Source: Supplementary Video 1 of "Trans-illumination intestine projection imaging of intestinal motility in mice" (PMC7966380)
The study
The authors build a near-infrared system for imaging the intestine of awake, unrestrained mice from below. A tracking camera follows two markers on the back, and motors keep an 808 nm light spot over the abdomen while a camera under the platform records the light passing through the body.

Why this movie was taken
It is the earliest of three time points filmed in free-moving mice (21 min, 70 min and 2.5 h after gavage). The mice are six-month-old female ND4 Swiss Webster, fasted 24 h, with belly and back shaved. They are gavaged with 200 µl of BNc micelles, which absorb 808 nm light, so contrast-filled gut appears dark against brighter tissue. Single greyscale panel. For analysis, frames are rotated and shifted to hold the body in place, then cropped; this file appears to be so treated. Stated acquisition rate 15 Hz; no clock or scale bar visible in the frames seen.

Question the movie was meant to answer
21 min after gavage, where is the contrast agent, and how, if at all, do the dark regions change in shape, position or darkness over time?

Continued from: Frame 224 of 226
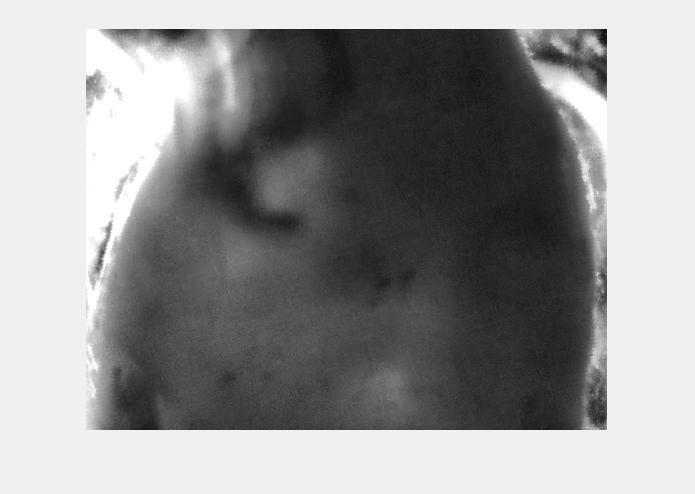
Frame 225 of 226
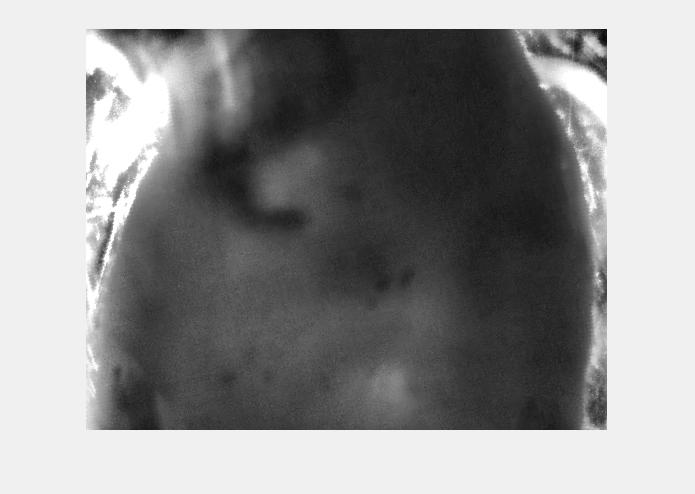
The filled bowel stays in its hook phase while the near flank relaxes, which helps separate the bowel's own shape from the trunk movement. In this single step (about 0.07 s at 15 Hz), the near flank swings back outward, undoing its sharp draw-in, and the upper band darkens again. Contrast could not drain and refill that fast, so the paling at frame 224 was a reversible optical effect of the body wall moving, probably from a change in tissue depth or light path.

The hook does not reverse with the flank. Its tip stays slender and reaches slightly farther toward the midline, with a softer outline, while the belly spots hardly move. My suggestion that the draw-in exaggerated the final hook is therefore weakened, and sustained muscle tone in the lower segment is the likelier explanation, though rotation of the loop remains possible. The headward lobe's edge blurs, but nothing visibly crosses the junction or advances beyond the tip.

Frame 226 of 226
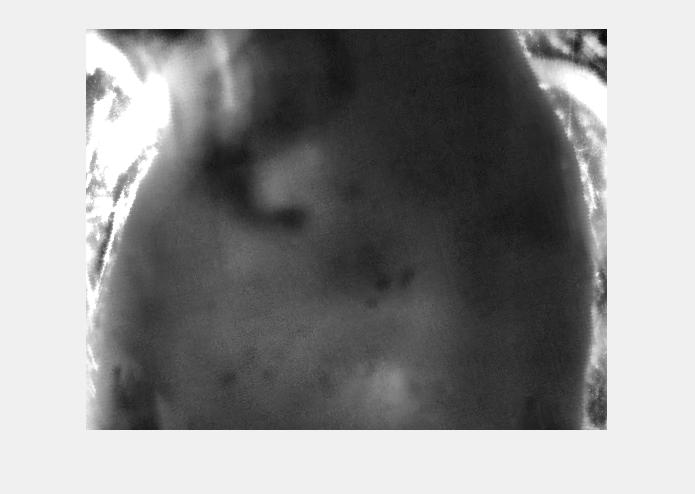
The filled bowel has probably reached the end of its reach and may be starting to refill at the tip, though one step of about 0.07 s at 15 Hz shows only a hint of this. The tip hardly advances toward the midline and looks slightly blunter, while the stretch above it stays slim. That matches the order I noted at frame 217, with the tip filling before the neck, but the change is close to frame-to-frame flicker. Both flanks and the belly spots hold still, so no trunk movement explains it.

Over the whole clip, about 15 s, the contrast stays in the same short segment, probably proximal duodenum. Swelling and narrowing sweep along it from the tip toward the upper band about every 0.9 s, or 65 times a minute. The band remains dark and no contrast visibly advances beyond the tip. Repeated short muscular waves that stir the meal within the segment are the best reading. Their pacing by Cajal cells, the segment's identity and whether the waves run forward or backward along the gut remain inferences, and slow or intermittent emptying could escape so short a recording.

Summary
The upper gut of an awake mouse sends short, regular contractions along a loop filled with a liquid meal. Contrast filled a short bowel segment, probably proximal duodenum, whose lumen shadows the 808 nm light. At 15 Hz the clip lasts about 15 s.

During roughly the first 1.2 s (frames 1-19), the trunk moved, so muscle action and passive deformation cannot be fully separated there. After that the trunk was mostly still, yet the lower end kept swelling into a blunt knob and slimming into a hook reaching toward the midline. Sixteen swellings followed one another about 0.9 s apart, with little variation in timing; one near frame 130 was weak.

The shape change travels. The tip swells first, the fullness then moves toward the upper band over about 0.6 s, and the narrowing follows in the same direction. Circular muscle probably contracts in turn along the loop. Cajal-cell slow waves could set the timing and enteric neurons the strength, but neither is visible here. The upper band stayed dark throughout.

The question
The movie answers this partly. At 21 min, the clearest contrast lies in one short, oblique segment beside the midline, and its shape changes repeatedly: it is a band in frame 1, a blunt knob in frame 110 and a slender hook in frames 159 and 226. The tip ends nearer the midline than it began, but early trunk movement probably explains part of that. Darkness moves within the segment without lasting loss, and brief paling, as at frame 224, follows body-wall movement. No contrast visibly advances beyond the tip.

Segment identity, stomach filling and emptying remain unresolved, because one projection mixes depths and 15 s is short.

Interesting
1. The segment cycles at about 65 per minute, faster than the roughly 40 per minute reported for the proximal small intestine of unanaesthetised mice (PMC7817771). Breathing is unlikely, since parts of the loop swell in turn and conscious CD-1 mice breathe about 150 times a minute (PMC5974713). I am confident of the repetition, less of why it is so fast. Recording respiration and slow waves alongside would test this, after confirming the frame rate.

2. The waves run from the tip toward the upper band. If the lobe at the upper band is antrum, they run backward, toward the pylorus, and could return duodenal contents and slow emptying; if the band lies downstream, they are ordinary forward waves. Isolated mouse jejunum shows both directions (PMC10703907). I am fairly confident of the direction in the image, less of its meaning. Following the first contrast to leave the stomach would settle which end is upstream.

3. A faint patch beyond the tip, present from the first frame, never visibly joins or darkens with it. It could be a deeper loop filled earlier, or unrelated tissue. Confidence is low; longer recordings, pre-gavage images and tomography would help.

